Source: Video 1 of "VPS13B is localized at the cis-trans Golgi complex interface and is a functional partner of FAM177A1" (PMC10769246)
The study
The authors study VPS13B, a large protein of a family implicated in bulk lipid transport between adjacent membranes and mutated in Cohen syndrome. It was already known to be concentrated in the Golgi complex; they ask where within it the protein sits.

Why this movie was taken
A live COS7 cell expressing three tagged proteins is filmed during a hypotonic shock, which expands the cytoplasm and reduces organelle crowding so that protein positions are easier to see. The proteins are VPS13B-Halo (codon-optimized human protein), ZFPL1-GFP (cis-Golgi marker) and GalT-RFP (trans-Golgi marker). It is a single merged colour panel showing green, blue and some pale pink or white signal; the text does not say which display colour is which protein. The printed clock runs from 00:00 to 08:30; it is labelled 'sec' but is most likely minutes:seconds, about 5 s per frame over 103 frames. No scale bar is visible.

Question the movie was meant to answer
How are the three labelled proteins arranged relative to one another, and does this change during the hypotonic shock?

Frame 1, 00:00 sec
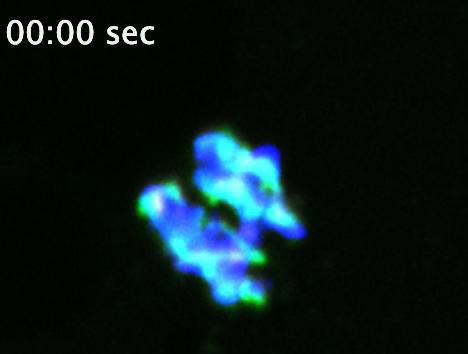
The Golgi complex of this COS7 cell receives cargo from the ER at its cis face, passes it through stacked cisternae where enzymes such as galactosyltransferase (GalT) modify its sugars, and ships it from the trans face. In mammalian cells the stacks are usually joined sideways into a ribbon. ZFPL1, a cis-Golgi membrane protein, and GalT, a trans-cisternal enzyme, therefore mark opposite sides of the stack. VPS13B belongs to a family of long, rod-like proteins thought to carry lipids between closely apposed membranes, so its position would indicate which membranes it could connect. Because cisternae lie only tens of nanometres apart, light microscopy blurs them together; hypotonic swelling should draw in water, dilute the cytoplasm and loosen this packing.

At the start the Golgi is still compact, with thick, lobed bands joined around small gaps, as expected of a ribbon. Its labelled proteins overlap through most of the bands, yet not completely: some rims and tips carry mainly one signal, and a few small patches contain a stronger third contribution. The surrounding cytoplasm is nearly dark, so the visible tagged protein is concentrated on Golgi membranes. Without a channel key, I cannot yet assign VPS13B to either face.

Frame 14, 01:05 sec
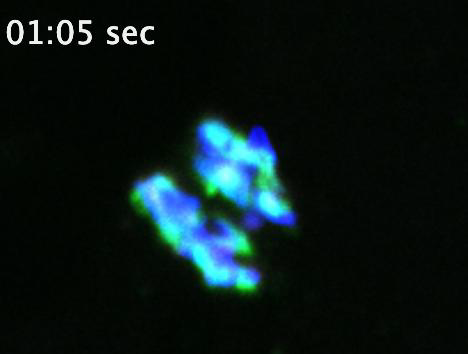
The Golgi mostly holds its form over this first minute, with little firm evidence of swelling. The bridge across the central gap thins until a small rounded element looks nearly detached, yet the two main bands barely move relative to each other, by at most a few per cent of the Golgi's width and not steadily. The labelled proteins also dim gradually, by roughly a tenth to a fifth. The bridge is therefore more likely a thin membrane bleaching or leaving focus than a connection being pulled apart, although slight early relaxation of crowding remains possible. The movie does not mark when the shock begins.

The tagged proteins become slightly easier to tell apart. One now forms a longer rim along the outer flank of the lower band, while another dominates the opposite side and some tips; most membrane still shows overlap. Such a lateral offset would fit a cis–trans stack seen partly edge-on, probably exposed by tilting or by less haze rather than by proteins moving between cisternae. The stronger third contribution at one end of the lower band fades, but this alone does not show VPS13B leaving the membrane.

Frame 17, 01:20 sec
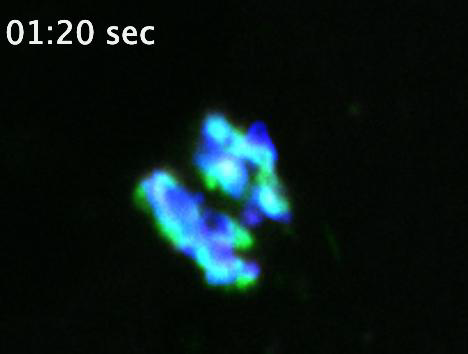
The Golgi largely holds its arrangement over these 15 seconds: both bands keep their outlines and the gap between them does not clearly widen, so any loosening is slow or has paused. The small rounded element keeps its place beside the upper band, with faint signal between them. It is therefore probably still tethered by thin membrane rather than drifting free.

The separation of the tagged proteins also persists. One protein still dominates the outer flank of the lower band, the tip of its inner prong and the underside of the upper band, while another dominates the upper band's pointed tips. Because these offsets face different directions, a uniform misalignment between channels cannot explain them all. They fit stacks lying at different angles within a ribbon, with distinct proteins on different cisternae or rims. Stable domains suggest that the proteins are not redistributing on this timescale, but VPS13B still cannot be placed on the cis or trans side.

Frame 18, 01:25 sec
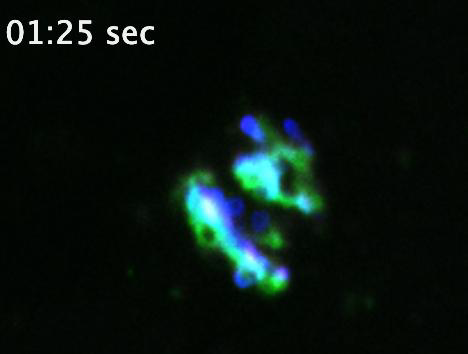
The Golgi changes abruptly: within 5 seconds the whole complex shifts sideways, its lower band narrows, and both bands resolve into thinner strands and rounded bodies. After a minute of little change, this suggests that the shock takes hold now. However, all three proteins dim together in the same step, one of them by nearly half, so part of the apparent opening comes from a new focal section and less haze as the cell moves. Water may be spreading the packed membranes, but this jump alone cannot separate that from structure that was already there.

Some membranes now look like small vacuoles. One tagged protein rings a dark centre on the lower band's outer flank, while another surrounds a body at its far end, as expected if cisternal ends or rims balloon with fluid. Fainter bodies occupy the gap, where one dark-centred profile was already visible.

The lower band now looks layered: one protein keeps the outer flank, a second favours the inner flank, and the third strengthens in the overlap and toward the inner side. This fits a stack seen edge-on, with proteins staying in their own compartments. Which layer contains VPS13B remains unassigned.

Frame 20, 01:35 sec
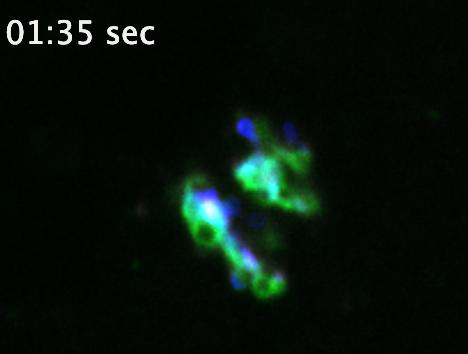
Golgi cisternae keep ballooning, steadily now rather than in a jump. The vacuole on the lower band's outer flank widens its dark lumen over 10 seconds, and a second dark-centred profile opens in the same protein's membrane at the band's far end. Water that has diluted the cytosol probably follows the remaining osmotic difference into the cisternal lumen, and flat cisternae have spare membrane to round up without new material. One protein outlines both vacuoles with little of the others, so at least some swelling membrane keeps its own identity.

Between the vacuoles the lower band thins into a narrow strand. The third protein stands out as two patches, one within the thick upper part and one along the strand's inner side, away from the vacuole rims. It could occupy a distinct cisternal zone, though overlap in depth remains possible. Bodies in the gap fade in place, more likely leaving focus than dissolving. VPS13B is still unassigned.

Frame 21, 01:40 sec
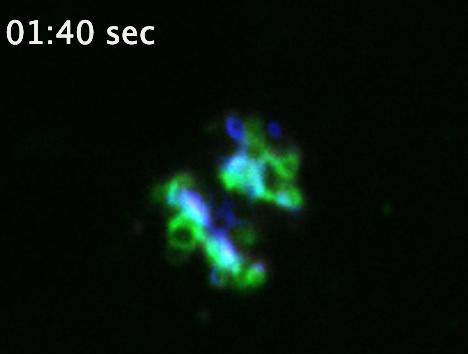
The Golgi's two differently marked compartments are now both swelling, each within its own membrane. The vacuole on the lower band's outer flank enlarges and bulges outward but stays joined to the band, its rim still carrying mostly one protein. The protein that dominates the upper band's tip now also surrounds a small dark lumen there, while the ring it already formed near the lower band's far end persists. Water is therefore probably entering separate cisternae, or separate parts of them, without visibly mixing their proteins.

Between vacuoles, the lower band resolves into two thick segments joined by a narrow waist. In both, one protein favours the outer flank and another reaches further toward the inner flank, with broad overlap between, as in stacks seen edge-on. The third signal stays in this band, toward the inner side, rather than on the large vacuole. VPS13B remains unassigned.

The bodies in the gap return as the Golgi shifts sideways, now with dark centres, supporting a focus change over dissolution. Focus may also explain why the outer-flank protein's far-end vacuole loses its clear lumen.

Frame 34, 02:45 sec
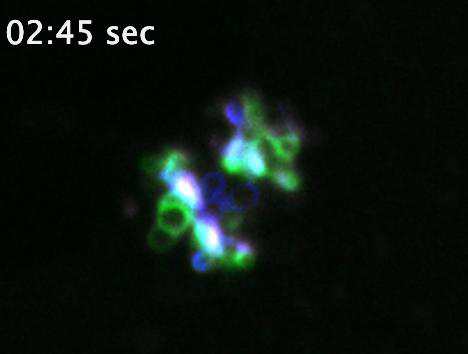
The swelling reaches the compartment facing the gap early in this interval: by about 02:00 the faint bodies there are three thin-walled vacuoles, two small and one larger, all outlined by the inner-flank protein alone. They then keep about the same size until 02:45, so this compartment fills within some 20 seconds rather than over the whole minute. Their rims are faint, perhaps because water entry stretches a limited amount of labelled membrane. The outer-flank vacuole also does most of its growth here by 02:00 and then enlarges slowly, still attached, with a fainter one beside it. A body beside the upper band fades and disappears within the last 10 seconds, and rupture cannot be told from leaving focus.

The third signal more than doubles in one 5-second step at 02:10, all over the Golgi and in the dim surroundings too, while the other two also rise. This is an imaging change, not evidence of recruitment. Before and after it the third protein is strongest in the lower band's two thick segments, where the other two proteins overlap, and it is not clear on either vacuole type. As membrane-spanning markers, ZFPL1 and GalT should outline separate swollen cisternae, so my guess is that VPS13B is the third protein, held where cis and trans membranes still adjoin.

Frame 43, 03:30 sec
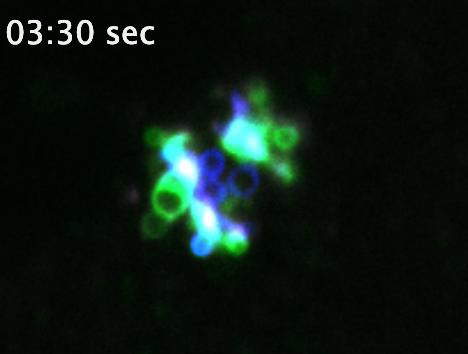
The Golgi keeps its swollen form, with water-filled compartments still attached to packed stacks and only slow further swelling. The lumen of the outer-flank vacuole grows by roughly a tenth in area, much slower than during the first half minute of ballooning, so water entry has slackened but not clearly stopped. Beside the upper band, a loop of outer-flank-protein membrane that was already dark-centred by about 02:00 stands alone as a clear round vacuole from 03:00. The strands beside it vanish within that same frame, so focus isolates it more than new swelling does.

The gap vacuoles still carry mainly the inner-flank protein, and the third, small one becomes clearer. The largest fades around 03:10–03:20, then returns in place, so focus rather than rupture explains its loss. Signals step up within single frames, the outer-flank protein at 03:00 and both flank proteins at 03:30, on vacuoles and bands together, as expected of an imaging change rather than recruitment. My earlier idea that stretching made these rims faint is therefore weakened.

The third protein remains strongest in the lower band's two thick segments and is not evident on either vacuole type. This supports, without proving, my guess that VPS13B stays where cis and trans membranes adjoin.

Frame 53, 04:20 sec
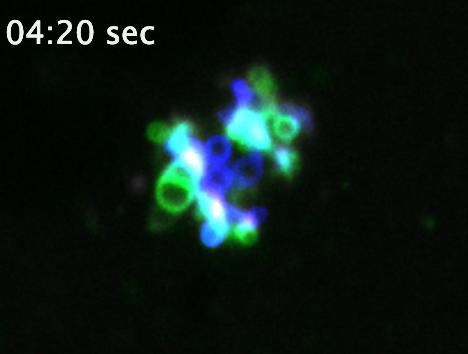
The Golgi keeps its swollen, partly unpacked form, while membrane carrying the inner-flank protein looks more prominent in several places. A faint body with this protein appears beside the upper band's vacuole from about 04:00, and a projection at the lower band's far end, faintly present before, stands out. Both become clear at 04:05, when this protein alone brightens by about a fifth across the Golgi within one frame. A focal or imaging change in this signal therefore explains the rise better than further cisternae swelling together.

The largest gap vacuole loses its thin, round outline and becomes angular, with a smaller lumen. It may be losing water or being pressed by its neighbours, though an off-centre section would look similar. The outer-flank vacuole stays open and rounds slightly, with a curved membrane separating its lumen from a smaller compartment against the band, so the swollen membrane is probably subdivided.

The third protein still concentrates in the two thick segments, not on the clear vacuole rims. This persistence fits my guess that VPS13B sits where cis and trans membranes remain apposed.

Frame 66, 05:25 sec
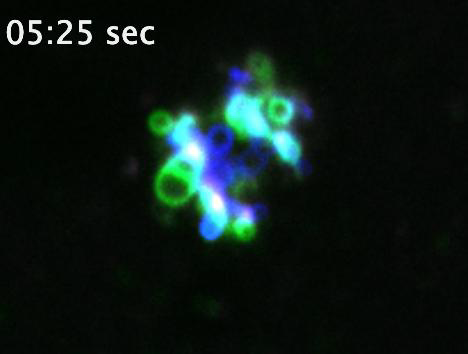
The Golgi keeps its swollen layout, with one more compartment slowly taking in water. At the lower band's upper end, a small body carrying the outer-flank protein, only faintly pale-centred before, shows a dark lumen by 04:50 and stays a clear ring, still beside the band. The large outer-flank vacuole changes little meanwhile, so cisternae probably fill at different times, although focus could help reveal the new lumen.

The upper band's side piece appears joined to its main mass from 04:30, which could be reattachment or simply a connection coming into focus. The largest gap vacuole fades in place without visible rupture.

The third protein stays in the two thick segments, and a smaller patch persists at the far end where the other two proteins meet, supporting my guess that VPS13B sits between cis and trans membranes. Yet the upper band, where the other two proteins overlap just as strongly, holds the third signal only weakly, at roughly half the lower band's peak or less. Cis–trans proximity alone may therefore not set how much of it gathers, unless that overlap is only in depth.

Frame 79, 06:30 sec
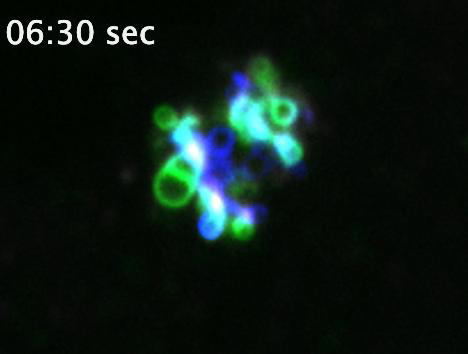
The Golgi keeps remodelling slowly, and the clearest change is in the smaller chamber between the outer-flank vacuole and the band. Its lumen opens from about 05:35, enlarging by roughly half, and the curved membrane between the two lumens sharpens into a bright partition. As it clears, its free wall proves to carry the inner-flank protein together with the outer-flank one, whereas the large vacuole's wall carries almost none of the former. Two walls of different composition side by side suggest two separate compartments pressed together rather than lobes of one membrane, and the chamber may be a cisterna holding both proteins. The large vacuole meanwhile widens only slightly.

The upper band is probably starting to loosen: its solid mass becomes patchier by 06:20, and its side piece shows a small, paler centre with more outer-flank protein at its tip. Refocusing could produce this too, as a faint ring between the bands comes and goes around 05:45 and the small upper-end vacuole blurs in place.

The third protein stays in the thick segments and the far-end patch, absent from the clear vacuole rims. The opening chamber does not visibly draw it outward, consistent with my guess that VPS13B is held at apposed cis–trans membranes.

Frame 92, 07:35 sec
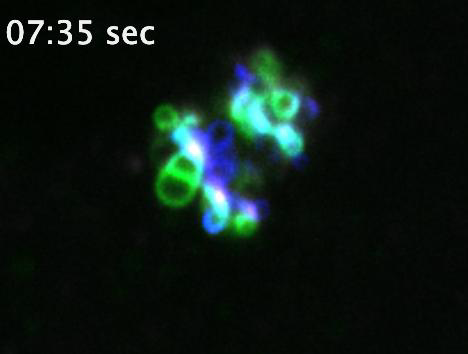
The swollen Golgi still adjusts slowly, mainly in the small chamber beside the outer-flank vacuole, whose lumen opens by about another third while the large lumen shows no lasting growth. The bright partition between them persists for the full minute without breaking, and their walls stay different: the small chamber carries both flank proteins, the large vacuole nearly only one. Membrane proteins would be expected to spread across a continuous surface, so this persistent contrast argues that the two lumens press together without fusing. The faintest gap vacuole fades, more likely by leaving focus than by rupture.

At the free end of the lower band, the rounded body shows a dark lumen again by 07:35. It was already a ring in the first minutes of swelling, and its centre returns as its over-bright inner-flank signal falls, so this is probably not new water entry. It carries mainly the inner-flank protein on its free side but overlapping markers toward the band, and the upper band's side piece has a pale centre inside a mixed rim. My earlier picture of single-marker vacuoles is therefore not universal: some cisternae may hold both proteins, or two swollen membranes may remain closely apposed.

The third protein stays in the thick segments and far-end patch, not on the clear rims, still fitting my guess that VPS13B is held between apposed cisternae.

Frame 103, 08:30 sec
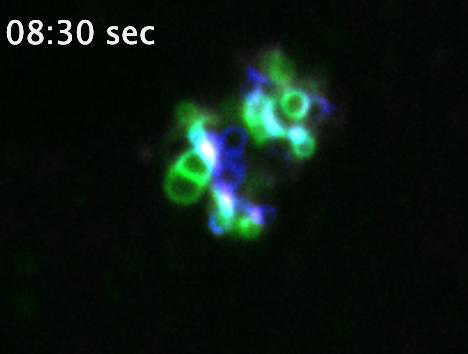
The Golgi ends the movie swollen but still held together, and its last visible change is in how the upper band is seen. There, the mixed side piece resolves by about 07:55 into a compact knob, where two proteins overlap, and a small ring carrying mostly the outer-flank protein around a pale lumen that was already visible. The mixed rim noted earlier was therefore probably partly a swollen cisterna overlapping a packed neighbour. The whole complex drifts and all three signals fall during the same seconds, so tilt or focus probably separates the two profiles rather than fresh swelling. The small vacuole at the lower band's upper end blurs in place too, more like leaving focus than collapse.

Beside the outer-flank vacuole the small chamber opens further, while the partition remains intact and the inner-flank protein still marks the small chamber but hardly the large one. The gap vacuoles keep their inner-flank protein, so the compartments stay distinct without visible fusion.

The third protein remains in the two thick segments and far-end patch, between membranes dominated by the other two. This fits VPS13B sitting at a cis–trans interface, where it could bridge apposed membranes. However, this assignment is still a guess without a channel key, and the movie does not test lipid transfer.

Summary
The Golgi passes cargo through stacked cisternae, with ZFPL1 on cis membranes and GalT on trans membranes. VPS13B belongs to a family thought to carry lipids between closely apposed membranes. At 00:00 the cell's Golgi is compact and its markers largely overlap, and it holds this form with little measurable loosening until 01:20. At 01:25 it shifts and opens abruptly, probably as the shock takes hold, although a focus change contributes. Water then probably enters the cisternae. A vacuole outlined by one protein on the lower band's outer flank about doubles its lumen area between 01:25 and 02:00, and by then three vacuoles outlined by a second protein fill the gap on the opposite flank. Swelling then slows sharply without clearly stopping: the outer vacuole enlarges gradually until about 07:00, and a small chamber beside it, walled by both proteins, opens from about 05:35 to the end. Thick, packed segments persist between the swollen compartments, and the third protein stays concentrated in them and in a far-end patch. The Golgi ends swollen but held together, with no visible fusion or confirmed rupture.

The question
The movie answers partly. Two proteins mark largely separate membranes on opposite flanks of the lower band, and the third concentrates between them where they meet. Overlap hides this order at 00:00. It emerges at 01:25, is clear at 02:45 and persists at 05:25 and 08:30. The shock therefore mainly exposes the arrangement, without obvious redistribution of the third protein; its one-frame brightening at 02:10 affects the whole Golgi and the surroundings, so it is an imaging change. If the flank proteins are ZFPL1 and GalT, as their vacuole-outlining pattern suggests, VPS13B lies at the cis–trans interface. The study's other movie displays VPS13B-Halo in the same tint as the third signal here, which supports this. Without a channel key the identity is still inferred, and one cell cannot establish generality.

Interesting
1. Segments rich in the third protein stay packed while neighbouring membranes balloon (02:45–08:30). Contacts there may resist separation, with VPS13B either tethering membranes or merely gathering where other tethers hold them. The pattern is fairly clear; the cause is unknown. Comparing swelling in control, VPS13B-knockout and rescued cells would test this.

2. The upper band shows overlap of the two flank proteins as strong as the lower band's, but the third signal there is roughly half as strong or less (05:25, 08:30). Cis–trans proximity may not set how much of it gathers, and stacks may differ in lipids or adaptors. My confidence is low because overlap in depth and bright, saturated signals could mislead. Three-dimensional super-resolution of all three proteins would help.

3. A partition divides the outer-flank vacuole, sharpening from about 05:35 and persisting at 08:30, and the two chambers have different walls: the smaller carries both flank proteins, the larger almost only one. This argues for two cisternae pressed together without fusing, one perhaps intermediate between cis and trans. I am fairly confident of the difference, less so of the intermediate identity. Adding a medial-Golgi marker, electron microscopy of the same cell, or photobleaching a lumenal marker in one chamber would test this.

